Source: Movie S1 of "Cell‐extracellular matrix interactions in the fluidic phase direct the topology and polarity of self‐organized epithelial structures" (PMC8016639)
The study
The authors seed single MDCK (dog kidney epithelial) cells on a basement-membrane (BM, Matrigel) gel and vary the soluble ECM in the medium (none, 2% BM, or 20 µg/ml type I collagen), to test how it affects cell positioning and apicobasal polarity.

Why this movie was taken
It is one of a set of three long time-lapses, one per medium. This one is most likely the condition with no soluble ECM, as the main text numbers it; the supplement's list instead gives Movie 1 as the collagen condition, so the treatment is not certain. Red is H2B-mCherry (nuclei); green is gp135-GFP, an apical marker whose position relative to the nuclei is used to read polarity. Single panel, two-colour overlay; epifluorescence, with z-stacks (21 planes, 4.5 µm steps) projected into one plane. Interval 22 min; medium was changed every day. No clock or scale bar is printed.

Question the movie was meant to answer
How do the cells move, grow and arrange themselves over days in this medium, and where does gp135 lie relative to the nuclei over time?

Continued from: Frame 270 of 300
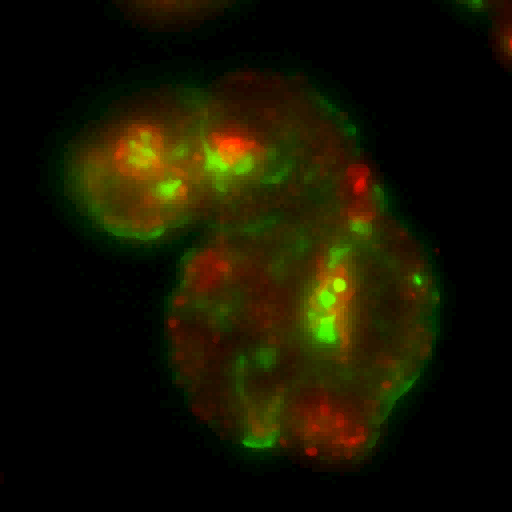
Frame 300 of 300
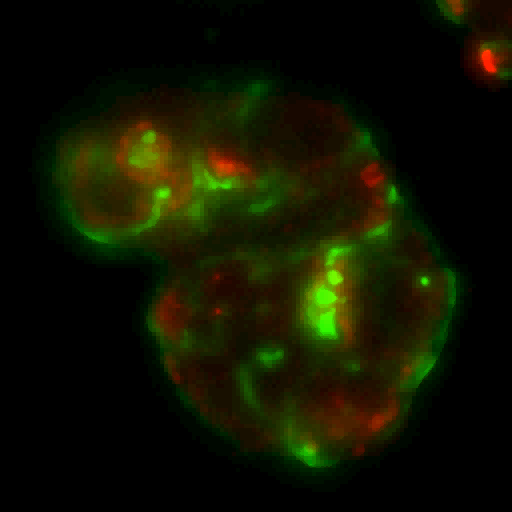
Fusion completes further while inner and outer apical domains are both kept. Over 11 hours the middle and large aggregates steadily fill the cleft on the left-hand side. A faint gp135 line is again traceable along their junction, so its earlier break-up was probably partly focus or tilt, and clearance is incomplete.

In the large aggregate, the bottom gp135 cap and left-edge nuclei sweep counterclockwise by roughly 25–30 degrees, reversing the earlier direction, while the row of gp135 spots stays put. This uncoupling supports an internal domain, though enclosure remains unproven. In the middle aggregate, gp135 thins into a branched, slit-like figure beside its H2B-bright nuclei.

In the left-hand lobe, the upper focus remains nucleus-ringed, but by about 7 hours the lower one extends as an arc to the outer rim, favouring a furrow over a closed lumen.

The H2B-bright pieces at the junction's edge stay compact and in place, which cannot separate a cluster of bright nuclei from condensed chromatin. By the end, cells have built fused, multi-lobed aggregates with mixed polarity, rather than uniformly inverted cysts.

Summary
MDCK cells use division, probably traction on the gel, and adhesion to become multi-lobed aggregates, while gp135 is sorted between outer and internal surfaces. At the start, scattered, mostly single cells show no polarity axis. Daughters stay paired by about 7 hours, and the first compact ball forms by about 17 hours, after another pair has docked onto it for some 5 hours and left again. From about 32 to 49 hours, groups rotate independently, collide and compact, and clones of different reporter level remain in patches. The lower ball and lobe carry gp135 rims at 42 hours, consistent with apical-out.

The central fusion leaves gp135 along the old boundary at about 50 to 53 hours, which condenses into an internal patch by 55 hours, ringed by nuclei. This domain becomes three-armed near 69 hours and a row of rounded spots by about 99 hours. Some gp135 seams fade or break up, probably by endocytosis or redistribution. By about 110 hours, the fused mass keeps both internal domains and outer gp135 caps. Shared field shifts at about 61 and 85 hours probably mark medium changes.

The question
The movie answers it in part. Movement and growth are clear: cells divide, rotate, crawl and merge (frames 20, 58, 104, 134, 246–300). Gp135 moves from outside the nuclei to a mixed position. Averaged over whole aggregates, it sits nearer the edge than H2B through the first 45 hours, by about 5–8% of each aggregate's maximum depth, and the two are about level from 88 hours. In the companion movie that looks like the 2% BM condition, the same measure starts outside too but ends 5–10% inside, with nuclei ringing gp135. Cells here therefore did not settle on uniform apical-in or apical-out cysts. An outer position early on is not itself abnormal: MDCK doublets in Matrigel typically start with apical proteins facing the matrix and then reorient (PMC11609601).

The treatment is best read as no soluble ECM, because the other two files show long tubules, as expected for collagen, and lobules, as expected for 2% BM. This is inference by elimination, from one field each. Projection and defocus prevent proof that internal domains are closed lumens, unequal reporter expression makes one-sided gp135 hard to read, and display brightness seems rescaled from frame to frame, so fading alone is weak evidence. Field shifts also remove some groups from view.

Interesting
1. Aggregates rotate independently, sometimes reverse, and generally slow as they grow. The central group at frames 89–104 took just under 4 hours per turn, whereas the larger right-hand aggregate turned only about 100 degrees in 12 hours. Traction may coordinate cells until size or fusion impedes it. Rotation is well supported, its cause is not. Test with nuclear tracking, traction microscopy and myosin or Rac inhibition.

2. Fusion may create internal apical surface by trapping outer membrane, as gp135 seams gather into a lasting patch (frames 134–166) that stays put while an edge cap sweeps about 30 degrees (frames 270–300). Confidence is moderate, because new apical delivery or an open furrow could look similar. Photoconvert surface gp135 before fusion, then use confocal sections with ZO-1 and medium dextran.

3. Gp135-rich aggregates still fuse, and gp135 weakens at some contacts, though one such line can be traced again later. Adhesion may overcome its anti-adhesive effect by clearing it locally. Fusion is clear, the mechanism is speculative. Image gp135 with E-cadherin, and compare fusion rates after gp135 knockout or endocytosis inhibition.

